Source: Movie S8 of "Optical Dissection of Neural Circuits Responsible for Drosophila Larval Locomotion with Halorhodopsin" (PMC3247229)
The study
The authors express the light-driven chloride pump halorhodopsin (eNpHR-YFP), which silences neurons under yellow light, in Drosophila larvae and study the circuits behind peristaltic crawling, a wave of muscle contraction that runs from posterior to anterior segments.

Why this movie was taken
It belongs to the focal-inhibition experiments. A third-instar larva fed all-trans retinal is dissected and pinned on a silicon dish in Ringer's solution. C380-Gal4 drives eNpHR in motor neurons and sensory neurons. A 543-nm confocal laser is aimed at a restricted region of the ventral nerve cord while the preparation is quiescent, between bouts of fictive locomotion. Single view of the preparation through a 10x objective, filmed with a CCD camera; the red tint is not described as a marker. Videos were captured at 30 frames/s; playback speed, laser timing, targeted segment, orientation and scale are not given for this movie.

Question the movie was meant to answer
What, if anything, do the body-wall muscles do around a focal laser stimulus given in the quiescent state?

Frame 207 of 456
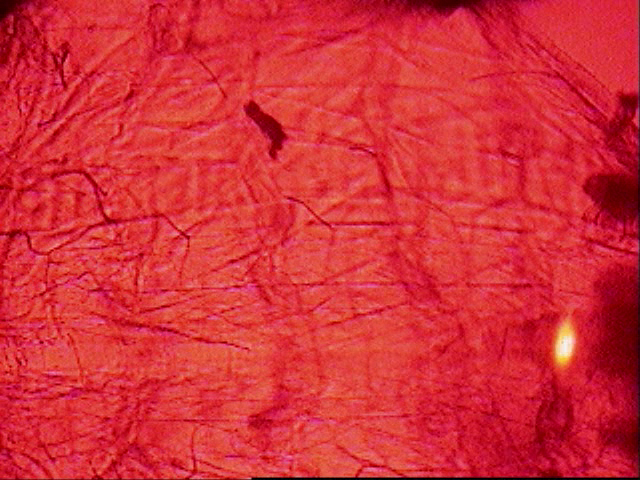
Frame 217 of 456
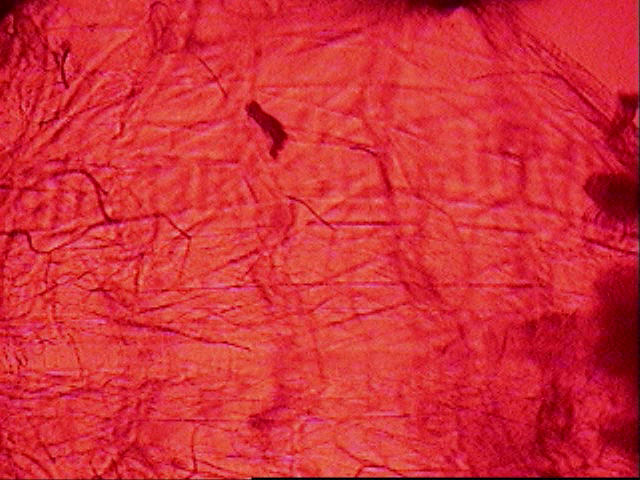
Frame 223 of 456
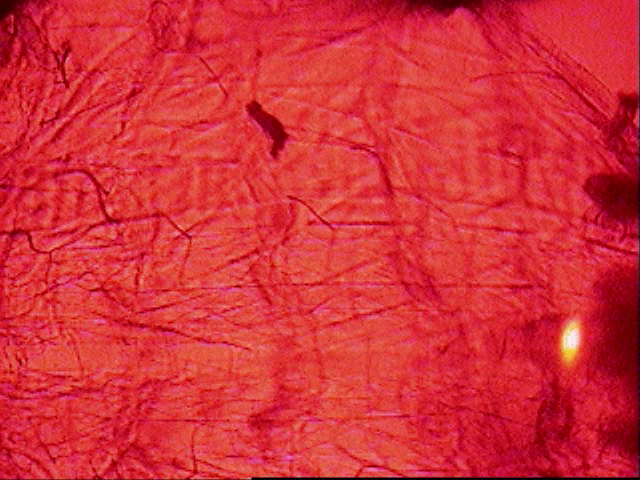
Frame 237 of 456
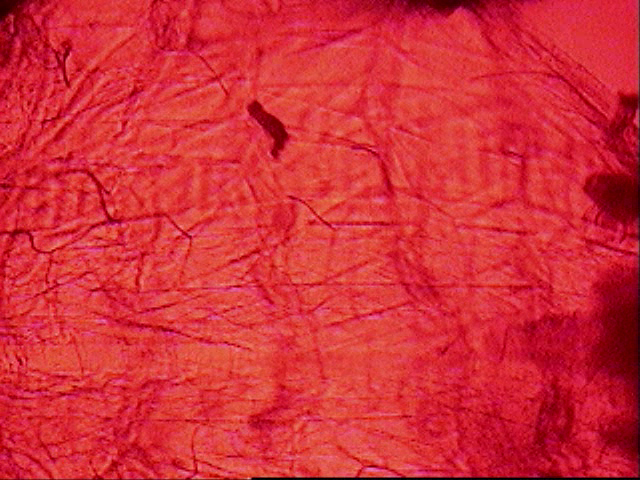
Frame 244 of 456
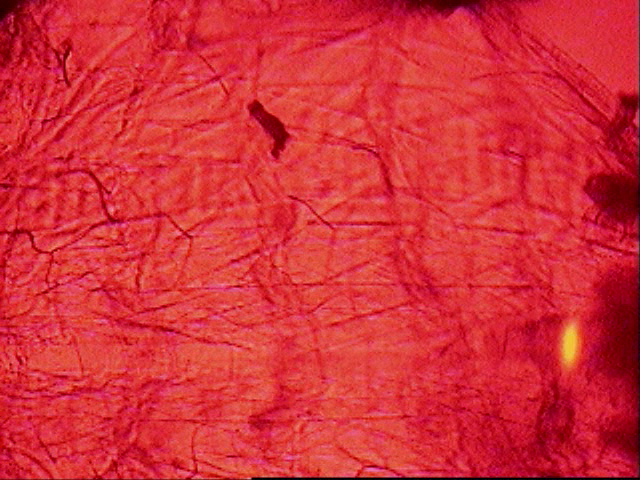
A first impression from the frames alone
A slow, graded slide of the quiescent body wall accompanies focal light and is not reversed in the dark. Seen: from about 0.3 s after first light, landmarks far from the cord move smoothly toward the lit end by roughly 1% of the visible length. Landmarks beside the target barely move. The slide runs through the dark gaps, ends by about frame 275 and does not recover. No segment bunches. Inference: displacement that grows with distance from a nearly fixed end is what elastic recoil would give if muscle beyond the far edge lost tension. Weak tightening of many muscles in view would look similar. Relaxation of one mid-view segment would instead lengthen that segment, which is not seen. The quiescent state may therefore hold some tone that the stimulus changes, although heating or mechanical settling could also do this. The background predicts no such lasting, widespread shift.

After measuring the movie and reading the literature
Resting larva's body wall creeps during focal light
In one resting, opened-up fly larva, both of the two bouts of laser light on the nerve cord coincided with a slow, tiny, lasting slide of the body wall toward the head end, but similar slow slides also occur in the dark and there is no control, so the light may not be the cause.

The controls that would decide this (no retinal, no driver, light off target, sham bouts) are not in the paper's movies, and the one timing test possible gave p of 0.095 to 0.12. What follows is one preparation and two light bouts.

The movie was made to show that silencing one segment's motor neurons at rest does not launch a crawling wave, and it does not: no segment bunches and no front travels. Yet the wall is not still. Tissue slides anteriorly by about 4 px in A5, falling to under 1 px in A1, starting 5 frames after first light, carrying on through the dark gaps of the scan and stopping about 8 frames after the bout. It does not come back.

The first reader stopped at frame 275. After a nearly flat dark interval, the second bout brings a second step with nearly the same pattern (cosine 0.89), about a fifth to a quarter the size, ending at frame 399 as the light ends at 400. So the slide accompanies 2 of 2 bouts. This is the best evidence that light matters.

The evidence against is substantial. Drift of similar pattern runs before light, and the clip opens with dark movement as fast as bout 1. In S7, the same preparation before its wave, the wall slides at about 0.08 px/frame in the dark, also graded, though backward on the left. Post-wave dark drifts in S7 and S9 are larger, and posterior.

The same dark fleck appears in Fig 7D, so segments can be named and the target is probably A2. Shortening is spread over A3 and A4; A2 hardly changes on the well-tracked side, while the lower side is unreliable and fits a step better than a ramp. Loss of tone in A2 alone has the wrong sign. Weak tightening of A3-A4, or release of tension behind the visible field, remain, and the movie cannot separate them (inference). Repeated halorhodopsin light can excite larval motor output, one route to tightening; viscoelastic creep is the main rival, and heating is not excluded.

The paper reports only the absence of a wave, and the searches found no report of such a slide.

I commit to this: the slide is real tissue motion; light speeds it with probability about 0.55, through halorhodopsin in neurons about 0.33. The deciding experiment is the same focal light at rest, with and without retinal and beside the cord, with both pins in view, a long dark baseline and at least ten randomly timed bouts per preparation.

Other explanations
1. Settling or spontaneous slow movement coinciding with light (about 0.40). For: dark pre-light drift has the same pattern, the clip opens with equally fast dark movement, S7 shows a graded dark slide at about 0.08 px/frame in the same preparation, p about 0.1, and larval bodies are viscoelastic (PMC9199175). Against: two onsets and two ends fall within 10 frames of light edges, and the 256-333 dark interval is nearly flat; S7 and S9 post-wave drift runs posteriorly.
2. Local heating by the laser (about 0.15). For: lasts with light. Against: movement is largest far from the spot, small beside it, and does not reverse in the dark. Heat acting on neurons is not excluded.
3. Stage, camera, focus or codec (<0.05). Against: the field is graded, the right moving under 1 px along the axis while the left moves 3-5 px.
4. Weak motor activity or a subthreshold wave (part of rival 1, about 0.1 of it). For: S7 shows slow movement before a wave. Against: no travelling front or bunched segment here.
5. Relaxation of the targeted A2 alone (about 0.05). Against: wrong sign on the well-tracked side.

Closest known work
Nearest: PMC3247229 (opened, source): focal light relaxes A2 during a wave, starts no wave at rest; whole-body light relaxes muscle. Same preparation. Left as new: a slow, lasting, multi-segment slide that coincides with light at rest.
PMC6029800 (opened): halorhodopsin in larval motor neurons inhibits first, then repeated pulses give contraction, with greater response to synaptic drive. Same tool and tissue; differs in whole-body 15-s light, 30-min intervals, no wall tracking.
PMC8134441 (opened): activating Canon interneurons relaxes body-wall muscle, also in dissected larvae. Differs in cells, light and sign.
PMC9199175 (opened): larval body shows stress relaxation as a standard linear solid. Supports passive creep; no light-evoked slide.

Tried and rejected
Stage or camera shift: rejected, field is graded. Duplicate frames: none in live footage. Pure single-segment step: rejected in upper rows, favoured in lower rows. Lengthening of A2: not seen on the upper side. Circular-shift tests in four forms: p 0.095-0.12, none significant. S7 dark pre-wave baseline, run as a null: graded slide of similar speed without light, which lowered my probabilities. Tracking S7 against an S8 reference failed during the wave, so only short-interval S7 comparisons were used.

